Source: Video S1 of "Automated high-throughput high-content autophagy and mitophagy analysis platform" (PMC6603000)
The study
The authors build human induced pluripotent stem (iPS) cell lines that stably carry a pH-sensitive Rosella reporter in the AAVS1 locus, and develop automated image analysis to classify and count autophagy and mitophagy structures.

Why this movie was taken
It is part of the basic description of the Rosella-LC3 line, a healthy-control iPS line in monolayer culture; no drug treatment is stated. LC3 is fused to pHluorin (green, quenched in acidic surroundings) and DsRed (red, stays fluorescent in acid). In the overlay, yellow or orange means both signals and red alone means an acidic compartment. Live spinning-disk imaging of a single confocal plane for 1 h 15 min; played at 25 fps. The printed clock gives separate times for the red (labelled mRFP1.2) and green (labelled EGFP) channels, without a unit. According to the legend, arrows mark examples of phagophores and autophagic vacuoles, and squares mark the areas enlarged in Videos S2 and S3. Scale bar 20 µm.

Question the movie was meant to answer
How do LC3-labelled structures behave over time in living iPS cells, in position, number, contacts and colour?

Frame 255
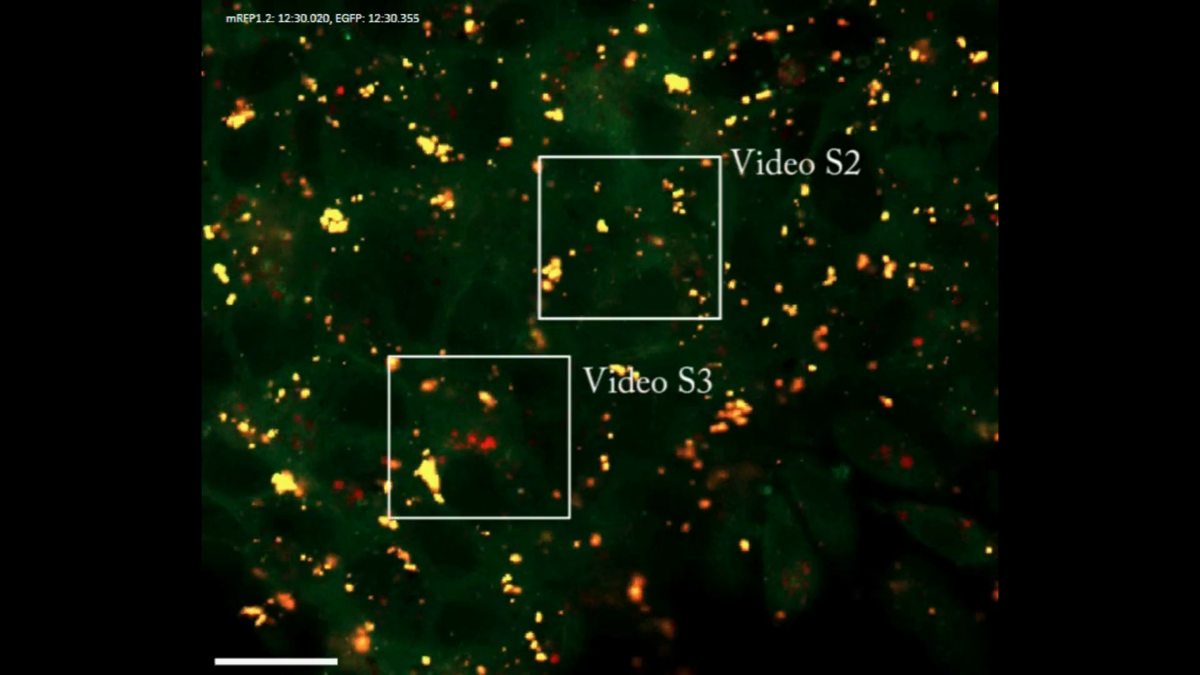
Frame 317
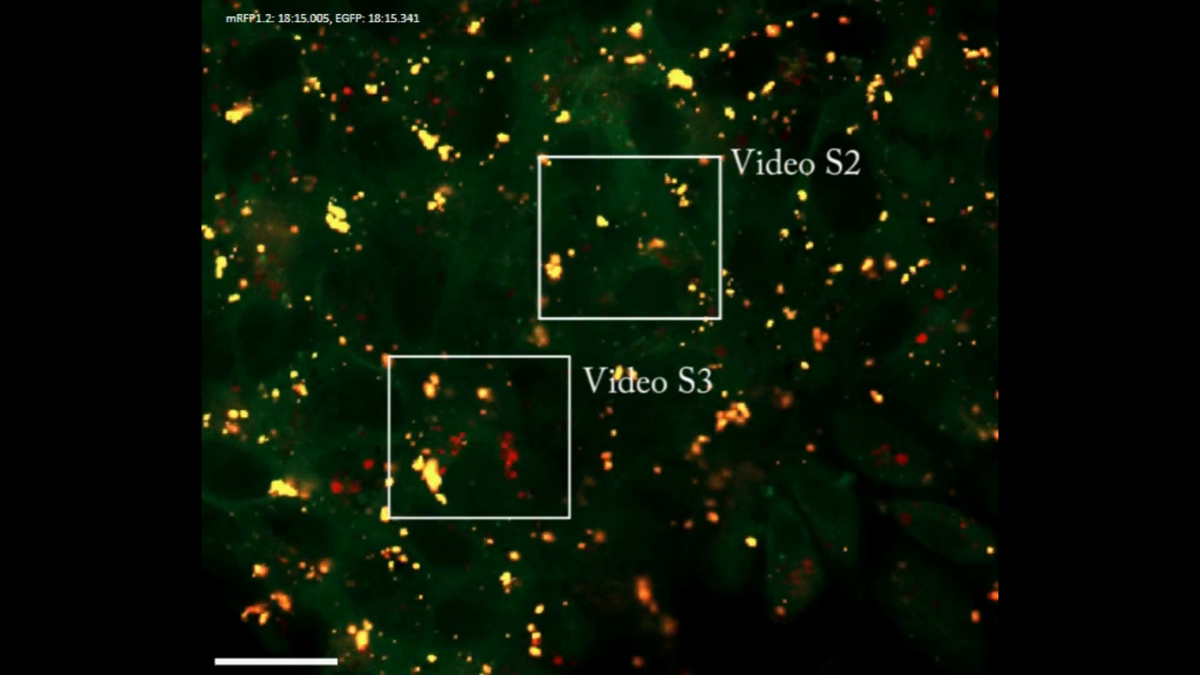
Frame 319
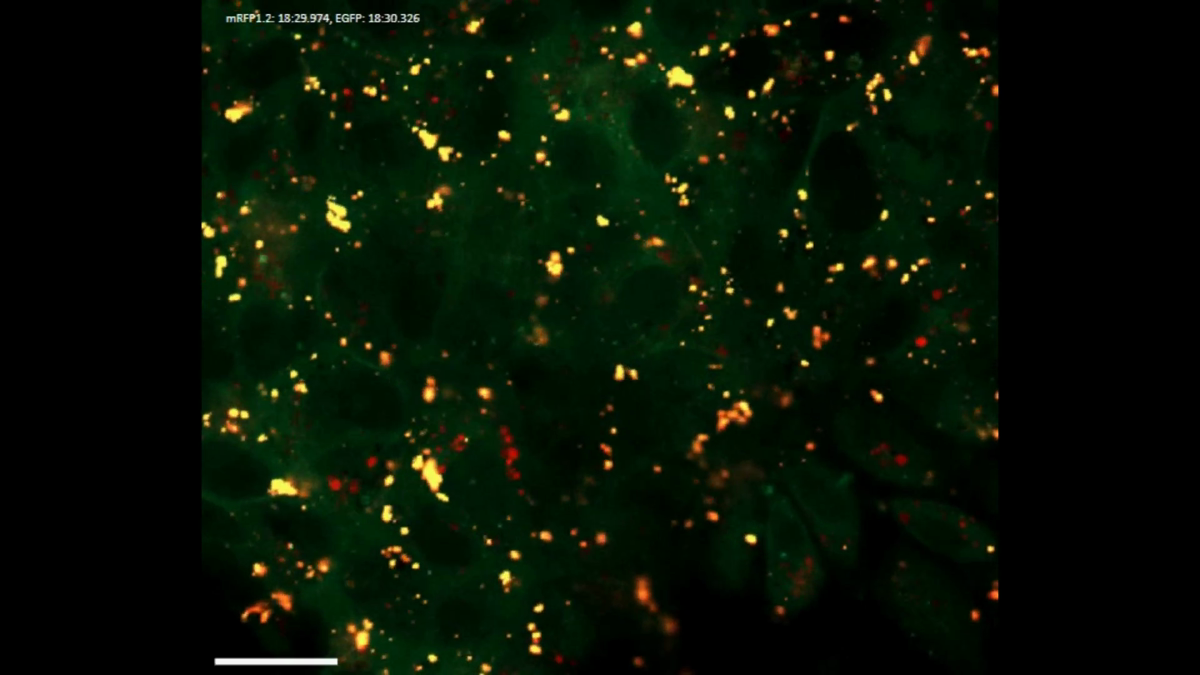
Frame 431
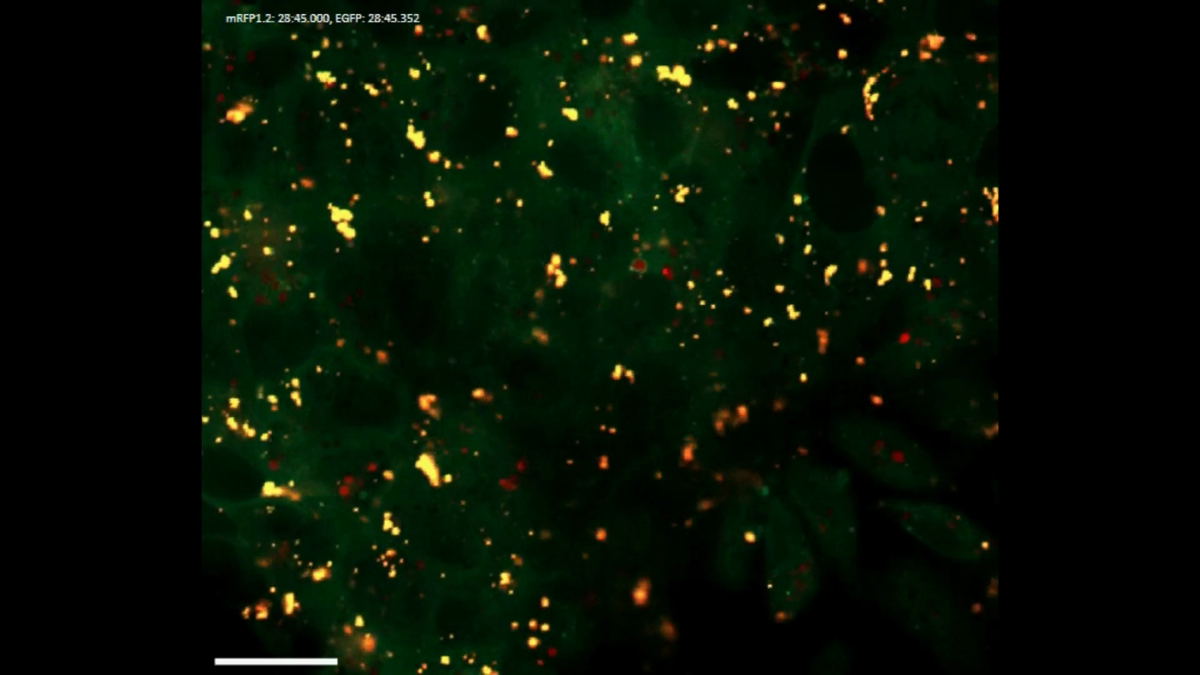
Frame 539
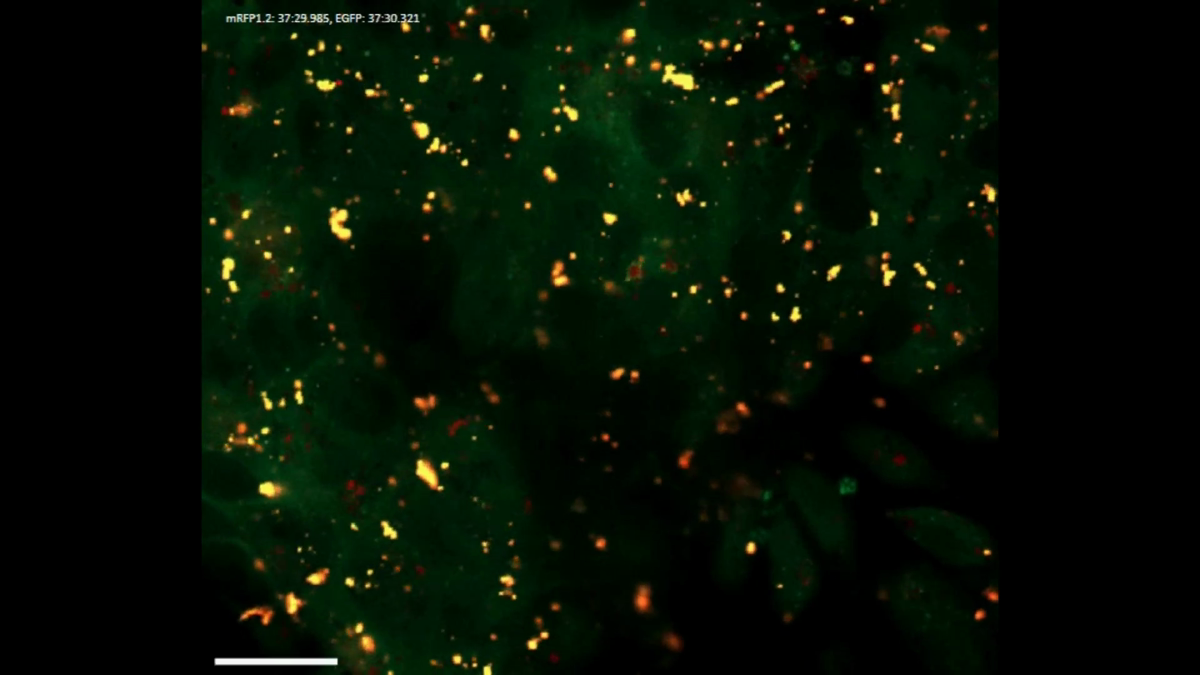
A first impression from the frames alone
Acidic LC3 vesicles split into two groups along the nucleus as the cell enters mitosis. Seen: a DsRed-only row on a dark nucleus bends into an arc (frame 283), then opens into two groups (frames 311-319) while diffuse LC3 enters the nucleus. By 37:30 the groups lie about 17 µm apart on opposite sides of a dark plate. Inference: autolysosomes travel with separating centrosomes and are shared before chromosomes segregate. The authors' labelled autophagic vacuoles include members of this group, so some motion chosen to show autophagy dynamics is probably driven by division. Later only one group stays clear in this plane, so equal inheritance is not shown.

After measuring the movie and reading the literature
Acidic vesicles part before a stem cell divides
In one dividing human stem cell, a cluster of acidic degradative vesicles splits around the time the nuclear boundary seems to open, and vesicle groups later lie on both sides of the chromosome plate, an event the authors themselves labelled in their close-up video.

What cannot be tested comes first. No centrosome, microtubule or lysosome marker, volume or inhibitor is available, and the cell does not reach anaphase by the end of Video S3. Spindle-pole transport and inheritance are therefore not shown, and everything rests on one cell.

The event itself is real. In the cell beside the yellow wedge, DsRed-only vesicles gather over the nucleus, bend into an arc and part into two groups between about 14 and 17 minutes. An angular kymograph shows one band forking into two; the vesicles were looser in the first seven minutes, so they converged before they parted. The signal centres go from about 4 µm apart at 13.7 min to 12 µm at 20 min; boxed groups are 15-18 µm apart at 35-38 min. The wedge moved only about 0.5 µm during the split, so drift is excluded.

The timing fits mitosis. Green reporter enters this nucleus from about 16 min (24 to 42 grey levels by 23.5 min) while two neighbouring nuclei do not rise. I infer nuclear envelope breakdown. A dark plate follows, mostly at 131-140 degrees, and the line joining the groups lies at 47-59 degrees, roughly perpendicular. Travel with separating centrosomes is the simplest reading, at about 65%.

Some measurements go against a clean story. Separation falls back to 9-10 µm at times between 23 and 29 min. Left-hand signal nearly vanishes at 25-29 min and returns at about 31 min, so the upper metaphase group is not tracked without a gap to the earlier left group. Most red signal is on the right before that. Both groups later fade while the monolayer retracts and dims. A second mitotic cell divides near frames 421-481 with only sparse red vesicles and, being in metaphase from the start, cannot test the split. There is no independent repeat: Videos S2 and S3 are crops of this recording and Video S5 uses a mitochondrial reporter.

It is not new to the paper. The Video S3 legend says 'partitioning of autophagic vacuoles previous to telophase', with arrows at both groups and at the 'Metaphase plate'. The first reader's suspicion that the authors passed over a division-driven motion is wrong for this cell. Figures 1-3 do not plot it. A review describes endolysosomal partition as ordered but imprecise, says mitotic lysosomes disperse, and leaves active movement open. What remains new is timing and geometry in one cell; I score it low.

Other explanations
1. Focus: groups separate in depth, or a different upper group coming into the plane at about 31 min (about 15%). For: single plane, signal gap at 25-29 min. Against: the arc itself opens continuously over 14-17 min at 15 s intervals. This rival is stronger for the metaphase position than for the split.
2. Passive displacement by rounding, envelope loss and spindle exclusion without attachment to poles (about 20%). For: a review calls it unclear whether mitotic lysosome movement is motor-driven or diffusive. Against: the right group stays compact and the final line is close to the spindle axis. Not excluded.
3. Stage drift or display scaling (below 2%): the neighbouring wedge moved about 0.5 µm during the split.
4. Stress from imaging: the monolayer retracts and this cell stays in metaphase for more than 35 min. 1 of 2 mitotic cells seen does go through anaphase, at about frames 421-481, so there is no general block. It could affect late positions more than the split at 15 min.

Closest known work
Nearest: PMC6603000 (source, passages opened): the same event in the same cell, named by the authors, without quantification that I found. Left as new: only the timing, the prior convergence and the angle, in one cell.
PMC8414588 (passages opened): review. Interphase lysosomes gather at the MTOC, disperse in mitosis and recluster in telophase; endolysosomal partition is 'ordered, yet imprecise', citing Bergeland 2001 (not opened). Differs: here the vesicles form two groups in prometaphase.
PMC6163544 (search abstract only): RAB5 endosomes cluster at spindle poles at mitotic onset; different organelle.
PMC6957743 (passages opened): lysosomes near chromatin in prometaphase; about leakage.
PMC8836802 (passages opened): unequal lysosome inheritance in human neural stem cells; daughters, not the prometaphase split.
PMC8909281 (passages opened): lysosome composition in mitosis; no positions in what I read.

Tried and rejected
Nuclear green divided by cytoplasmic green: rejected, because the cytoplasm patch leaves the cell after about 35 min and makes a neighbouring nucleus appear to fill too; raw values at 13-24 min were used. Automatic centroids after 37 min: rejected, too few red pixels (40 µm distances are spurious). Counts per group: not reported, segmentation merges touching vesicles. Equal inheritance: untestable, no anaphase. Repeat in the second mitotic cell: sparse red vesicles, no split visible.

